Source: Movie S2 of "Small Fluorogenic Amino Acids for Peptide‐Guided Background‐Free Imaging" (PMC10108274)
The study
The authors make small fluorescent amino acids, build them into peptides, and test these as probes for microscopy, including peptide-PAINT, a super-resolution method that localises single labelled peptides at their target.

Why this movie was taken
It is a time-lapse of a single synaptosome prepared from the brain of mice whose endogenous PSD95, a postsynaptic scaffold protein, is fused to HaloTag. The synaptosome was incubated with peptide 16 (500 nM in the related figure), a PDZ-domain-binding sequence (SSIESDV) in which isoleucine is replaced by a benzoselenadiazole amino acid. The signal is taken to be this dye, designed to emit more strongly in non-polar surroundings. One grey-scale panel, 18 by 18 pixels, with no printed clock or scale bar. The file has 6000 frames. Frame interval and pixel size are not given.

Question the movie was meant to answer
How does the fluorescence of the peptide within a single synaptosome behave over time?

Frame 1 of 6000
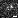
A synaptosome is a nerve terminal sheared from brain tissue and resealed, often with a piece of postsynaptic membrane and its dense scaffold still attached. In that scaffold, PSD95 uses its PDZ domains to grip the C-terminal tails of membrane proteins, helping to hold glutamate receptors opposite the release site. Peptide 16 imitates such a tail: its SSIESDV sequence matches the end of the NMDA-receptor subunit GluN2B, and its final valine should sit in the PDZ groove. PDZ grips are typically weak and reversible, so peptides should come and go, and the benzoselenadiazole should brighten when binding shields it from water. The recording tests whether that exchange appears as fluctuating light at a single synapse.

At the start, peptide emission is already uneven: one strong, elongated patch lies beside two weaker spots near the centre, above a mottled background of noise and perhaps free peptide. The uniform bar near the corner is probably a scale mark, not peptide. The spots probably mark peptide held at scaffold sites, but related PDZ proteins, membrane lipid or noise could contribute, and the PSD95-HaloTag signal is not shown. One frame cannot establish binding; repeated disappearance and return at the same sites would support it.

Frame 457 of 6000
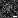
Peptide emission in this synaptosome is intermittent, as expected if peptide 16 binds the scaffold briefly and lets go. The starting patches dim over the first few exposures, each of which fills about ten frames of the file. Around frame 51 a burst brighter than any of them fills a broad area beside the centre, and it is gone by the next exposure. No clear burst follows until 381, apart from a weak glow near 281, although the centre averages slightly brighter than its surroundings. Visits too weak or too short to see probably continue. From 381 to 441 light returns four times. The strongest return, at 391, lies close to the strongest starting patch, and those at 381, 431 and 441 lie beside the earlier weaker pair.

Photobleaching alone could explain the losses but not the returns. Probably, peptide leaves a PDZ groove, its dye dims in water, and fresh peptide from solution later occupies the same or a nearby groove. Dye blinking or brief contact with membrane could look similar. By frame 457 only scattered dim spots remain, and with the frame interval unknown no dwell time can be given.

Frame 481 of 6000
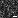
The synaptosome is in its dim state, with no clear visit by peptide 16 since the flashes around frames 431 to 441. Faint spots change place from one exposure to the next, both near the centre and toward the edges, and none approaches the strength of the earlier bursts. A weak elongated streak near the centre at frame 457 is replaced by small separate spots at 469, and another streak appears by 477. That is no more than the surrounding flicker, and its unchanged look at 481 is a repeated image, so it does not show peptide staying bound.

The peptide is presumably still in solution, where water should keep its benzoselenadiazole dim, so a quiet spell fits PDZ grooves left empty between visits. It does not prove them empty: bleached peptide, or unlabelled native tails, could occupy them without light. Another clear flash at an earlier site would be more informative.

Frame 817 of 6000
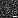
Peptide 16 returns to the centre of the synaptosome several times. The strongest burst, near frame 521, lights a broad patch to one side of the centre, next to where light returned at 391. Weaker glows cross the middle from about 611 to 631, and a second clear burst appears near 661 on the opposite side of the centre. Both strong bursts are gone by the following exposure. Peptide arriving from solution, filling PDZ grooves in different parts of one scaffold and soon leaving, would look like this. A single fixed dye that blinks would keep returning to one place.

Around frames 761 to 771 a compact patch brightens well outside the central area over two exposures, close to a faint spot seen at 481, while only a weak glow shows in the centre. Its breadth and its appearance in two exposures make noise unlikely. It may be peptide stuck to a membrane fragment or the glass, so not every bright flash need come from PSD95. By 817 only scattered flicker remains.

The return beside the 391 site supports repeated visits to one central region, although membrane contact there would look the same.

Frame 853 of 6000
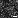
Peptide 16 probably makes one short visit to the central part of the synaptosome in this interval. At frame 841 a broad patch of emission appears just beside the centre, where the preceding exposure showed only weaker streaks. By frame 847 it has broken down to ordinary flicker, and frame 853 is a repeat of the same exposure.

The patch's breadth is the better evidence: light from even a single dye should spread by diffraction, whereas compact points such as the off-centre one at frame 829 are easier to explain as noise. A peptide seated in a PDZ groove and released within about one exposure would give this pattern, as expected for a weak, reversible grip. Bleaching, or a brief brush with membrane lipid, would end just as abruptly. The patch overlaps the site of the stronger burst near frame 521, so it adds a further return to that side of the centre, though it is weaker and too spread out to be assigned to one groove.

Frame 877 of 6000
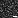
Peptide 16 appears to visit the central part of the synaptosome again, with two emission patches in quick succession. At frame 857 a broad patch brightens just beside the centre. By frame 869 that site has dimmed and a stronger, elongated patch with a fainter branch lies a few pixels away, on the other side of the centre. By frame 877 only weak streaks remain.

Together with the flash at 841, this makes central return visits more convincing than that event did alone. Each PSD95 carries three PDZ domains, and scaffolds hold many PSD95 copies, so closely spaced sites could be filled by different peptides, or by one that lets go and rebinds nearby. The elongation could mean two neighbouring peptides or one moving during the exposure, though noise smoothed between so few pixels can also draw out a shape. Dye blinking explains the shift in position less easily, but peptide sliding along membrane lipid remains possible.

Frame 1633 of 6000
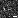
Peptide 16 now visits the centre of the synaptosome often. Clear bursts appear near frames 971, 1011, 1081, 1131, 1161, 1291, 1391, 1421, 1551, 1591 and 1611, so that about one exposure in five holds strong central emission. That near 1591 is the brightest so far. The one at 1129 is a moderate member of the series. Most are dark again by the following exposure, and the next burst usually lies elsewhere within the same central area.

This steady supply of bright flashes suggests that unbleached peptide keeps arriving from solution, the replenishment that peptide-PAINT relies on. Changing positions argue against one fixed dye recovering from a dark state, and fit several reachable PDZ grooves spread over a scaffold. The brightest patches could mean several grooves filled at once, a small peptide cluster, or one dye in an especially water-poor pocket.

Near 981 a patch as bright as the strongest central ones lies at the edge of the field, far outside the central area. Membrane fragments or glass are as plausible there as PSD95. Such distant flashes are rare, so most bright emission does favour the synaptosome. By 1633 a short bar lies near the site of the 1129 burst and a brighter streak lies off-centre.

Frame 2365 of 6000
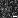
Peptide 16 keeps the centre of the synaptosome busier than before. About one exposure in three now holds a strong patch, against one in five in the preceding stretch. The brightest bursts come near frames 1701 and 2071, with weaker ones near 1691, 1801, 1961 and 2001. From about 1761 to 1801 five exposures in a row carry central light, but its position shifts among them, so this looks like a succession of visits rather than one peptide held in place.

The hooked patch and short bar near 1999 are one event in this series, gone by the next exposure. Peptide unbinding or bleaching would end it so quickly. With so few resolvable details, the gap between hook and bar could be noise dividing one broad spot.

The higher rate could mean that more PDZ grooves have become reachable, perhaps as peptide works its way past resealed membrane, or that the synaptosome lies closer to focus. These are guesses. The 1701 burst extends toward the off-centre streak of frame 1633, so I would now give that streak more weight as part of the same emitting region. The weak bar nearby at 2365 is little above the flicker and does not by itself show rebinding.

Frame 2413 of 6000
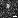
Peptide 16 switches on abruptly in the synaptosome again, forming a bright patch, though less bright than the bursts near frames 1701 and 2071. The site shows only flicker through frame 2397, and by 2413 a broad, elongated patch stands there just off the centre. Steady uptake into the terminal should brighten gradually, so a jump like this fits peptide arriving from solution and its dye becoming shielded from water, although a dye leaving a dark state would also jump. Its breadth could mean several PDZ grooves filled at once or one peptide moving during the exposure. Its departure has not yet been seen.

A weaker broad glow at frame 2373, gone by 2381, is probably a shorter visit on the opposite side of the centre, about two patch widths away. If each patch is blurred to roughly 0.3 micrometre, as diffraction would produce, that gap is wider than the typical PSD95 density of about 0.33 to 0.43 micrometre measured in mouse hippocampus (PMC4842999). Some central flashes may therefore come from membrane or other PDZ proteins, although larger densities with several PSD95 clusters could also span it.

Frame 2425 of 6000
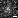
Peptide 16 has left most of the site it lit at frame 2413, and emission now comes from closer to the middle of the synaptosome. By frame 2417 the broad patch has fallen to weak flicker. A short oblique bar beside the centre just meets the patch's lower edge, with a compact spot next to it and a dimmer one beyond. The pattern looks the same at 2425, probably a repeat of one exposure, so it gives no evidence of lasting binding.

The patch therefore lasted no more than about one distinct exposure, which suits a weak PDZ grip, though bleaching would end it as sharply. The bar could be peptide rebinding in a neighbouring groove, sliding along membrane, or a fresh arrival from solution. Drift of the synaptosome explains it less well, because the patch did not move intact. The compact spots are weaker evidence, since noise also makes isolated points, but their clustering near the centre modestly supports several binding sites there.

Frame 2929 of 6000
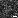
Peptide 16 makes many strong visits to the synaptosome before a quiet spell, and some return to the same place. Near frame 2501 a bright patch lights one side of the centre. Near 2571 another, equally bright, lights the opposite side and stays visible, dimmer, in the next exposure. At 2677 and in the exposure after it, light comes back close to the 2501 site, and further bursts follow near 2711 and 2821. A weak, reversible PDZ grip refilled from solution would behave this way. The two pairs of consecutive exposures suggest that some peptides stay through an exposure change, or that a neighbour fills in quickly.

At frame 2845 emission spreads across the centre in three linked patches, the outer ones about two patch widths apart, with one again beside the 2677 site. Several peptides on one large scaffold, a peptide cluster moving over membrane, or out-of-focus light could give that spread. It is wider than most single PSD95 densities are expected to be.

From the following exposure to 2929 only flicker remains. Bright peptide therefore does not collect at these sites even after a dense run of visits.

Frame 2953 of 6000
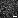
The synaptosome remains in a quiet spell, with no clear visit by peptide 16 since the spread of light near frame 2845. A short curved streak just off the centre at frame 2937 is no brighter than isolated spots near the edge, and by 2949 it has given way to other weak spots. Frame 2953 repeats the same exposure, so it does not show peptide staying bound.

The pause is not complete darkness. In bursts-free stretches the centre still averages slightly brighter than its surroundings, so a little bound or membrane-held peptide, or visits much shorter than an exposure, probably go on. A synapse holds roughly 300 copies of PSD95 (PMC4842999), and PDZ domains usually bind such tails with low-micromolar affinity. If all those grooves were open to 500 nM peptide, many should be filled at any moment. The weak average glow with separate flashes above it therefore suggests that only part of them is reachable, perhaps because native tails fill them or resealed membrane shields the cytoplasmic scaffold. Bleached peptide, weaker binding than assumed, or a dye that stays dim in most bound poses could also explain it.

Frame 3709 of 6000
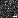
Peptide 16 ends the quiet spell around frame 3011 and then visits the synaptosome more densely than at any earlier time. From there to about 3281, roughly two exposures in three carry central light. The curved patch at 3079 is one of the weaker events. The strongest come near 3141 on one side of the centre and 3281 on the other, and light moves about within the central area between them. Several PDZ grooves filled in turn from solution, sometimes overlapping, would produce such a run.

The activity then drops at once. From the exposure after 3281 to about 3621, only a few weak glows appear in more than thirty exposures, including the faint patches near 3583. A short cluster of strong visits follows from 3631 to 3651. Peptide in solution should not vanish and return so quickly, so access to the sites probably changed instead, for example as the scaffold tilted or moved relative to the focal plane, or as a mobile peptide cluster came and went. A chance lull is possible.

At 3709 the brightest features are compact spots that noise explains as readily as bound peptide. The surroundings have not brightened clearly, so emitting peptide shows no sign of spreading through the field.

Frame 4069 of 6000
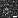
Peptide 16 returns to the synaptosome in a series of visits, the strongest near frame 4009. After a short pause, patches appear near 3751, 3801 and 3821, brighter ones near 3911 and 3921, and others near 3961 and 3971. They fall on different sides of the centre, as expected if several PDZ grooves are filled one after another.

At 4009 emission jumps to a bright, elongated patch just off the centre, with a fainter tail curving toward the middle. It is gone from there in the next exposure, and a broad, weaker pair of patches crosses the centre near 4031. The length of the bright patch exceeds what a single stationary dye should show, although saturated display exaggerates it. Several PDZ grooves filled together, one peptide moving along membrane, or a small peptide cluster touching down would all fit. Its strength so late argues that bright, unbleached dye is still available, probably from solution.

At 4069 a weaker three-lobed patch lies near where the tail ended, and close to a faint glow at 3949. This may be peptide revisiting one central region rather than a remnant of the burst, but both signals are too weak to establish rebinding.

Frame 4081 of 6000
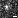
Peptide 16 switches on strongly in the synaptosome again, beside emission that was already there. By frame 4077 a bright core about two pixels wide has appeared within roughly a pixel of the upper lobe of the weak patch at 4069. The patch's other two lobes stay almost in place, now hanging below the core like short legs. Noise should rarely repeat such a layout in two different exposures, so I would now treat the 4069 patch as probable peptide rather than too weak to use.

A second peptide may have filled a PDZ groove close to one already occupied. Alternatively, a peptide that bound late in the earlier exposure gave only part of its light then and its full brightness in the next. A dye settling into a less polar pocket, leaving a dark state, or touching membrane also remains possible. Frame 4081 looks the same as 4077, probably a repeated exposure, so how long the core lasts is still unknown.

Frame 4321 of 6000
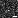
Peptide 16 leaves the strong site of frame 4081, then returns to the synaptosome four more times. The core and its legs are gone in the next exposure, so the core lasted about one exposure. Other PDZ-peptide pairs of low-micromolar affinity often separate within a fraction of a second, so rapid release is plausible, but bleaching or a dark state would look the same.

A patch appears near 4151 on one side of the centre. Near 4181 a broad one lights the place where the legs of 4081 had hung, probably a repeat visit to that site after a dark gap. At 4281 a bright, bent streak appears nearer the middle, and near 4311 a broader patch brightens just beyond it, on the side away from the lost core. Peptide filling neighbouring grooves, or sliding along membrane during the exposure, could give the streak its shape.

By 4321 only one compact spot stands out near the centre. A late rebinding is possible there, but its tiny size makes noise equally likely.

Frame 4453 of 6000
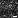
Peptide 16 produces two clear bursts in the synaptosome, the second with a wide glow. Near frame 4381 a patch lights well to one side of the centre and is gone by 4387. At 4409 a bright oblique streak appears just off the centre, with a fainter haze reaching across the middle. The exposures before and after it are dim, so both streak and haze lasted about one exposure.

The streak could be peptide in one or several PDZ grooves, but the haze is too broad for a single fixed dye in focus. If patches are blurred to about 0.3 micrometre, as diffraction would produce, it spans roughly half a micrometre, nearer the size of a nerve terminal than of most PSD95 densities. Peptide moving along membrane lipid is therefore plausible, as is out-of-focus light from a passing peptide cluster.

At 4453 two weaker spots appear, one close to the streak's brightest part. This may be a return to that site, but their small size leaves noise possible.

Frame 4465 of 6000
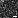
The synaptosome falls quiet again, with no clear visit by peptide 16. The two weak spots at frame 4453 are gone by 4457, leaving only faint streaks where they stood. Frame 4465 looks the same as 4457 in that area, probably a repeated exposure, so it does not show a longer dark period.

If those spots were peptide, each left its site or went dark within about one or two distinct exposures, as a weak PDZ grip would allow. Brevity alone cannot separate binding from noise, though, and compact spots nearly as bright now appear far from the centre, where a synaptic scaffold is less likely. I would therefore give less weight to the possible return to the 4409 streak's site. The strong burst at 4409 still stands out, but this interval gives no sign that it left peptide stably held and emitting on the scaffold or in membrane.

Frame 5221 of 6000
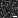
Peptide 16 visits the synaptosome repeatedly until about frame 4991 and then stops. Clear central bursts appear near 4491, 4521, 4551, 4581, 4661 and 4751, with the modest spot at 4591 among the weaker ones. Strong bursts near 4881 and 4911 follow, each more than twice as bright as that spot, with others near 4921 and 4941. Their positions again vary within the central area. Bright dye was therefore still reaching the scaffold, or the membrane around it, shortly before the end.

From about 5001 to 5221 no central burst appears in any exposure. The faint average glow of the centre, present until then even in burst-free stretches, also falls to the level of the surroundings. The switch is abrupt, whereas bleaching of a peptide supply or loss of binding sites one by one should thin the visits gradually. The average brightness and noise of the surrounding field hardly change. Possible causes are the synaptosome detaching or moving out of focus, or a change in the recording or its excitation light that this movie does not report. A sudden loss of every reachable PDZ groove is harder to explain.

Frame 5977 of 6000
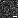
The synaptosome shows no clear visit by peptide 16 to its central region in any exposure of this interval, extending the silence that began near frame 5001. The short bar off-centre at frame 5599 is no brighter than the strongest noise, and frame 5977 has only flicker, brightest near the edges. A broad, faint glow near the edge of the field around 5311 is probably the best sign that some emitting peptide is still present and excited, but it is a single weak event.

The silence is too long to be chance. Before it, strong bursts filled nearly one exposure in four, and the longest earlier stretch without one was about a third as long. Averaging all these dark exposures leaves almost no excess light at the centre, so visits have not merely become shorter or weaker. In DNA-PAINT, reactive oxygen made by excited dyes gradually destroys binding sites (PMC6321339), and selenium could promote such damage, but that should have thinned the visits before ending them. A lost or defocused synaptosome, or an altered recording, suits the sudden end better. None of these is reported here. The earlier bursts remain consistent with reversible binding, but they do not identify PSD95 as the partner.

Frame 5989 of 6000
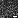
The synaptosome ends the recording quiet, with no distinguishable visit by peptide 16. Weak spots and short streaks have rearranged since frame 5977. One compact spot sits close to an earlier one, and a short bar lies near the centre, but neither exceeds similar features elsewhere in the field, so noise is enough to explain them.

Averaged over the dark exposures since about 5001, the centre is no brighter than its surroundings, so any peptide left in the terminal emits too weakly to mark it out. That argues against much bright, lasting uptake into membrane, where a polarity-sensitive dye should glow, provided that the terminal is still in focus and excited. Bleached peptide would be invisible. Showing that the earlier bursts came from PDZ grooves would need the PSD95-HaloTag signal for position, and a peptide lacking the terminal valine, which should bind PDZ domains poorly, as a control.

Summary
Peptide 16 imitates the C-terminal tail of GluN2B, which PDZ domains of PSD95 grip in the postsynaptic scaffold. Such grips are usually weak, so peptide should repeatedly bind and leave, its dye brightening where water is excluded. In this synaptosome emission was intermittent and frequent. The file holds about 600 distinct exposures, each repeated for about ten frames. In the first 500, nearly one in four held a strong central burst. Bursts were fewest in the first thousand frames, with strong ones near 51, 391 and 521, and more frequent afterwards. The brightest included 1591, 1701, 2071, 2501, 2571, 3141, 3281, 4011, 4081, 4881 and 4911. Most lasted about one exposure. Dense runs, as from 3011 to 3281, alternated with lulls, as from 3291 to 3621. Positions varied within one central area, while equally strong flashes outside it were rare, as at 771 and 981. After about frame 4991 central emission stopped abruptly and did not return.

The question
The movie answers well for this one synaptosome. Peptide fluorescence comes as brief, separate bursts over a weak average glow, without gradual build-up or decline, until a sudden end near frame 5001. Whether one exposure was bright said almost nothing about the next, and successive bursts lay about as far apart as bursts chosen at random. A single fixed dye that blinks cannot explain that pattern. Fresh peptide reaching several sites can, whether these are PDZ grooves or patches of membrane. The central area, about as wide as a PSD95 density if each patch is blurred by diffraction, fits a scaffold. The frame interval is unknown, so dwell times in seconds and rates per second stay unknown. PSD95 is not shown, so the binding partner is unproven.

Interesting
1. Emission sometimes spread widely, as across three patches at 2845 and in the broad haze at 4409, and bright flashes at 771 and 981 lay outside the central area. Peptide may also touch membrane, glass or other PDZ proteins. Confidence is moderate, because the scale is inferred and defocus fits. Overlay localisations on PSD95-HaloTag, and compare a peptide lacking the terminal valine.

2. Separate flashes over a weak glow suggest that few PDZ grooves are reachable: a synapse holds roughly 300 copies of PSD95 (PMC4842999), and low-micromolar affinity would predict many filled at 500 nM. Native tails or resealed membrane may block them. Confidence is low, because the affinity of this dye-bearing peptide is assumed. Permeabilise synaptosomes, vary peptide concentration, and add unlabelled competitor.

3. Central bursts and the weak glow ended together near frame 5001, with about a hundred dark exposures after. Chance is excluded. Gradual damage to sites, known from DNA-PAINT (PMC6321339), should have thinned visits first. Detachment, loss of focus or a change in recording is likelier, with moderate confidence. In Movie S1, with peptide 15 in another synaptosome, bursts continue to the end. Check the original recording and a focus marker, then refocus and supply fresh peptide.

